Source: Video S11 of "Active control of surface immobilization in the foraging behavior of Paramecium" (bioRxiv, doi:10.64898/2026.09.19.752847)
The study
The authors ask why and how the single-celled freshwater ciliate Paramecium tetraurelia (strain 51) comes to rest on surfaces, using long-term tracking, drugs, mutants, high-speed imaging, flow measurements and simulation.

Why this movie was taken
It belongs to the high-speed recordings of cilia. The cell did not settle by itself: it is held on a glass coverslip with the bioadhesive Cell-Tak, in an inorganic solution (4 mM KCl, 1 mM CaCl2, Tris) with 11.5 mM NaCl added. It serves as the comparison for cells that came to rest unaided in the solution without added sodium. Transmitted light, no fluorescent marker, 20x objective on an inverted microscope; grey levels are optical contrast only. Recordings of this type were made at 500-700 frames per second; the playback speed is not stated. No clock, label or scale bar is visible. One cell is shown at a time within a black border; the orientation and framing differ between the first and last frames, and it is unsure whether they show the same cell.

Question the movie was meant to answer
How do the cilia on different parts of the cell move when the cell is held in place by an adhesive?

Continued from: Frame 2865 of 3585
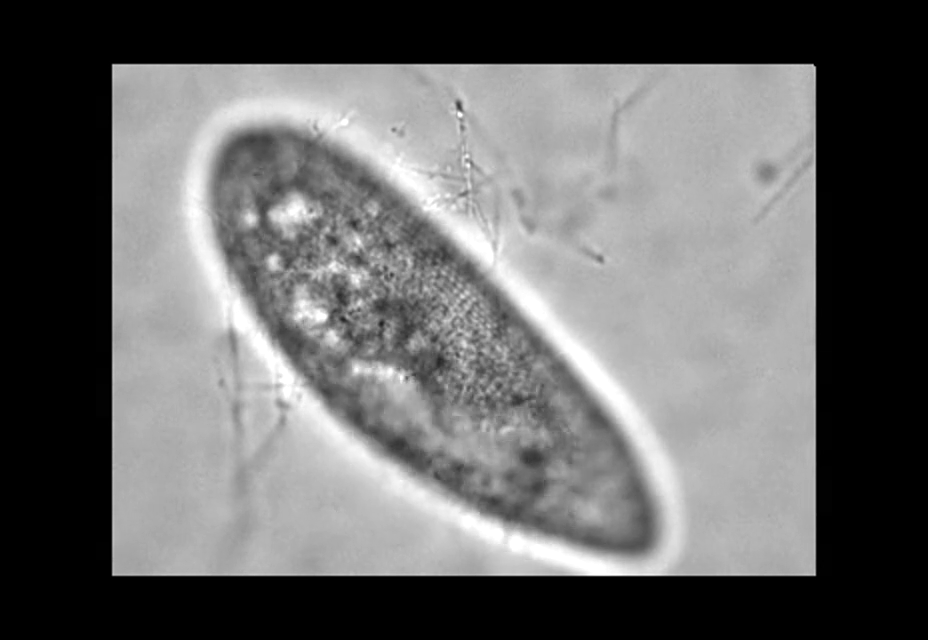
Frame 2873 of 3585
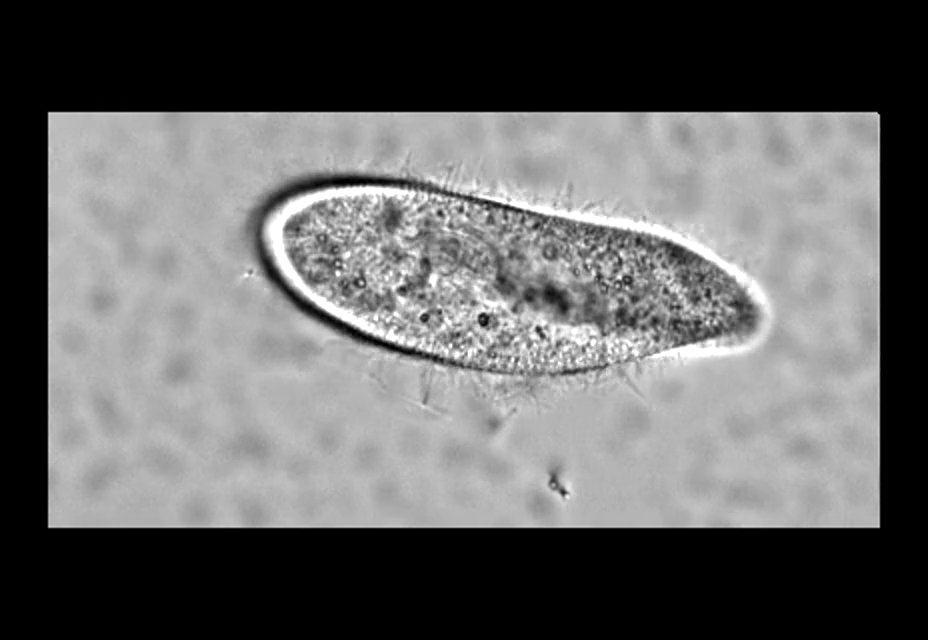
The movie has most likely moved to a fifth glued *Paramecium*, so the fourth cell's ciliary and vacuole changes stop here. This cell is focused nearer mid-body, with cilia resolved along both flanks. Its poles are blurred by a broad halo, so missing cilia there say nothing about loss or arrest.

A slanted dark and bright band runs from near an indented margin toward faint nested arcs at mid-body. These are probably the oral groove and the buccal cavity at its inner end, which would make the narrower pole anterior. Dark-ringed bodies in the cytoplasm are probably crystals. Only a few thin needles lie beside this cell, so it may have discharged fewer trichocysts than the earlier ones and been less irritated by mounting.

Since the switch, the outline and crystals hold their places and the flank cilia differ only subtly. If each movie frame is one recorded frame, that is just 10-14 ms, too short to separate slow beating from stillness.

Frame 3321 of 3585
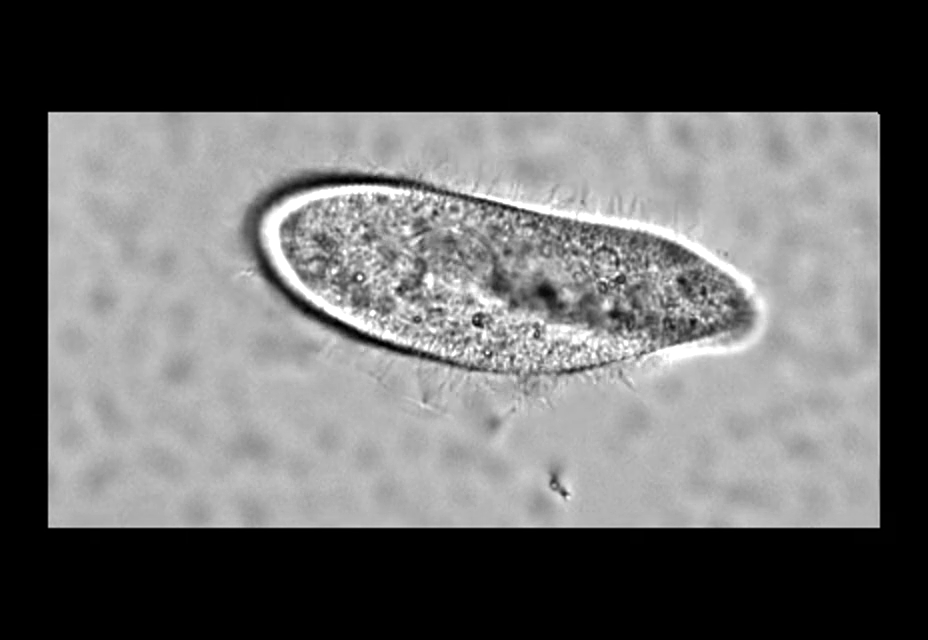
The fifth cell keeps beating both its somatic and its oral cilia while the glue holds it almost, but not completely, still. The nested arcs at mid-body darken and fade regularly, about once every 41 frames in one zone and every 28 in the next, roughly 12-25 Hz if each movie frame is one recorded frame. They are probably rows of oral cilia lining the buccal cavity; neighbouring crystals stay equally sharp, so focus changes would not explain this. Along the flank opposite the indented margin, cilia change from crossed tufts to a more evenly spaced, curved row, and those on the mid-body margin near the groove rearrange even faster.

The whole cell creeps steadily toward the presumed posterior, by just under one percent of body length, while nearby debris stays put. A slightly elastic attachment must be yielding, but forward-swimming strokes would push the cell the other way, so what drives the creep is open.

A thin-walled round body, faint at first, becomes clear in the anterior half. It may be the anterior contractile vacuole filling, but a vacuole carried into focus is equally possible without discharge. A posterior dark patch fades and crystals change contrast, consistent with continued cytoplasmic streaming.

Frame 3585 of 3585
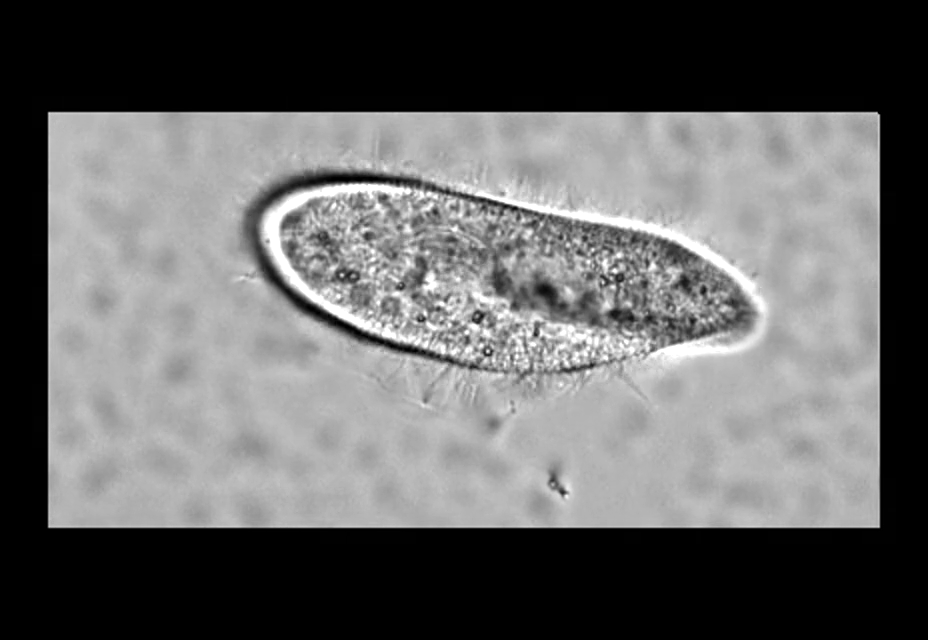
The fifth cell probably expels water from its anterior contractile vacuole. The thin-walled round body in the anterior half keeps its size to about frame 3451, then shrinks and is gone by about 3499, while crystals beside it remain distinct. If each movie frame is one recorded frame, it vanished within about 60-90 ms, fast enough for discharge through a pore. Shrinking before it disappears favours the contractile-vacuole reading over drift out of focus, though no pore or ring of ampullae is resolved.

The cell's slow creep toward the presumed posterior continues to about one percent of body length near frame 3463. Then the whole body springs back almost halfway by about frame 3511, and creeps again. The recoil coincides with the vacuole's disappearance, but a brief change in ciliary thrust could also cause it, and nothing here separates the two. The adhesive holds throughout, elastically.

Somatic cilia on both flanks keep rearranging, and long ones splay beside the groove, consistent with beating that persists to the end. The nested buccal arcs go on darkening and fading, still roughly once every 40 frames in their steadiest zone, so oral cilia probably beat to the end as well. Posteriorly, a second dark-ringed crystal comes into view beside another, as streaming would produce.

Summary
*Paramecium* swims and feeds with dynein-driven cilia anchored in its cortex. Here glue holds the cortex, so ciliary force should move water instead of the cell. The movie shows probably five cells in turn (from about frames 1, 718, 1433, 2152 and 2867), each for roughly 1.0-1.4 s if movie frames equal recorded frames.

Each body stayed in place, except that the fifth crept by about one percent of body length until frame 3463, sprang back almost halfway by 3511 and crept again. Somatic cilia rearranged from one closely spaced frame to the next. Regular flicker in the mouth region of all five cells points to beating oral cilia. Long cilia at the posterior tip of the second and third cells changed little.

The interiors stayed active. Granules, crystals and vacuoles changed position or focus, probably through cytoplasmic streaming. The first cell's contractile vacuole emptied between frames 169 and 229 and began to refill after about 541. A probable anterior one in the fifth cell shrank and vanished between 3451 and 3499. No food vacuole was seen to form.

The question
Largely answered for glued cells. Somatic cilia keep beating over much of the resolved margin: around the first cell's sharp pole (1-713), along the second cell's flanks (721-1429), beside the third cell's groove (1433-2145) and on both flanks of the fifth (2873-3585). They show no single shared rhythm at these margins. In the fourth cell, a metachronal wave runs from the mouth toward the narrower, probably anterior pole, one band every 50-75 frames (about 7-14 Hz). Oral cilia beat with narrower rhythms: one cycle per about 18 frames in the first and second cells, 15-16 in the third and 19-24 in the fourth, or about 20-45 Hz. The fifth is slower (28-44 frames, about 11-25 Hz). These rates assume one recorded frame per movie frame and no faster beat hidden by sampling. Cilia at the posterior tip barely move, and one flank tuft in the first cell does not beat. Glue therefore does not cause general ciliary arrest. Stroke direction could not be read.

No self-settled cell appears in this movie. In a companion recording of needle-free cells, presumably self-settled (Video S10), one shared rhythm spans the oral groove from near the anterior pole to the mouth. In the glued cells such order is confined to the mouth and the fourth cell's strip. Differences in cell orientation and focus could contribute.

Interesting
1. Water expulsion continues under glue. In the first cell, one probable ampulla faded just as the emptied vacuole brightened again (541-713), as if draining into it. I am fairly sure of this discharge and refilling, less so of the fifth cell's discharge. Osmoregulation may be independent of how a cell is held; compare vacuole cycle lengths in glued, self-settled and swimming cells at matched osmolarity.

2. Needles lie around several cells, densest near the second cell's anterior end (721-1429), and are probably discharged trichocysts. They are absent around the cells of Video S10. Release was not seen, so confidence is moderate. Mounting may provoke calcium-triggered secretion and also alter beating. Trichocyst antibodies and discharge-deficient mutants would test both ideas.

3. Posterior-tip cilia hold a similar fan while flank and groove cilia rearrange. Tail cilia are reported not to beat in *Paramecium* [PMC8208649], so this is probably a fixed property of that region, not an effect of glue. Confidence is moderate; the same measurement in self-settled and swimming cells would test it.

4. The fifth cell's recoil (3463-3511) coincided with the loss of its anterior vacuole. That could be chance, a brief change in ciliary thrust, or a mechanical effect of expulsion; recording several vacuole cycles in one glued cell would tell.

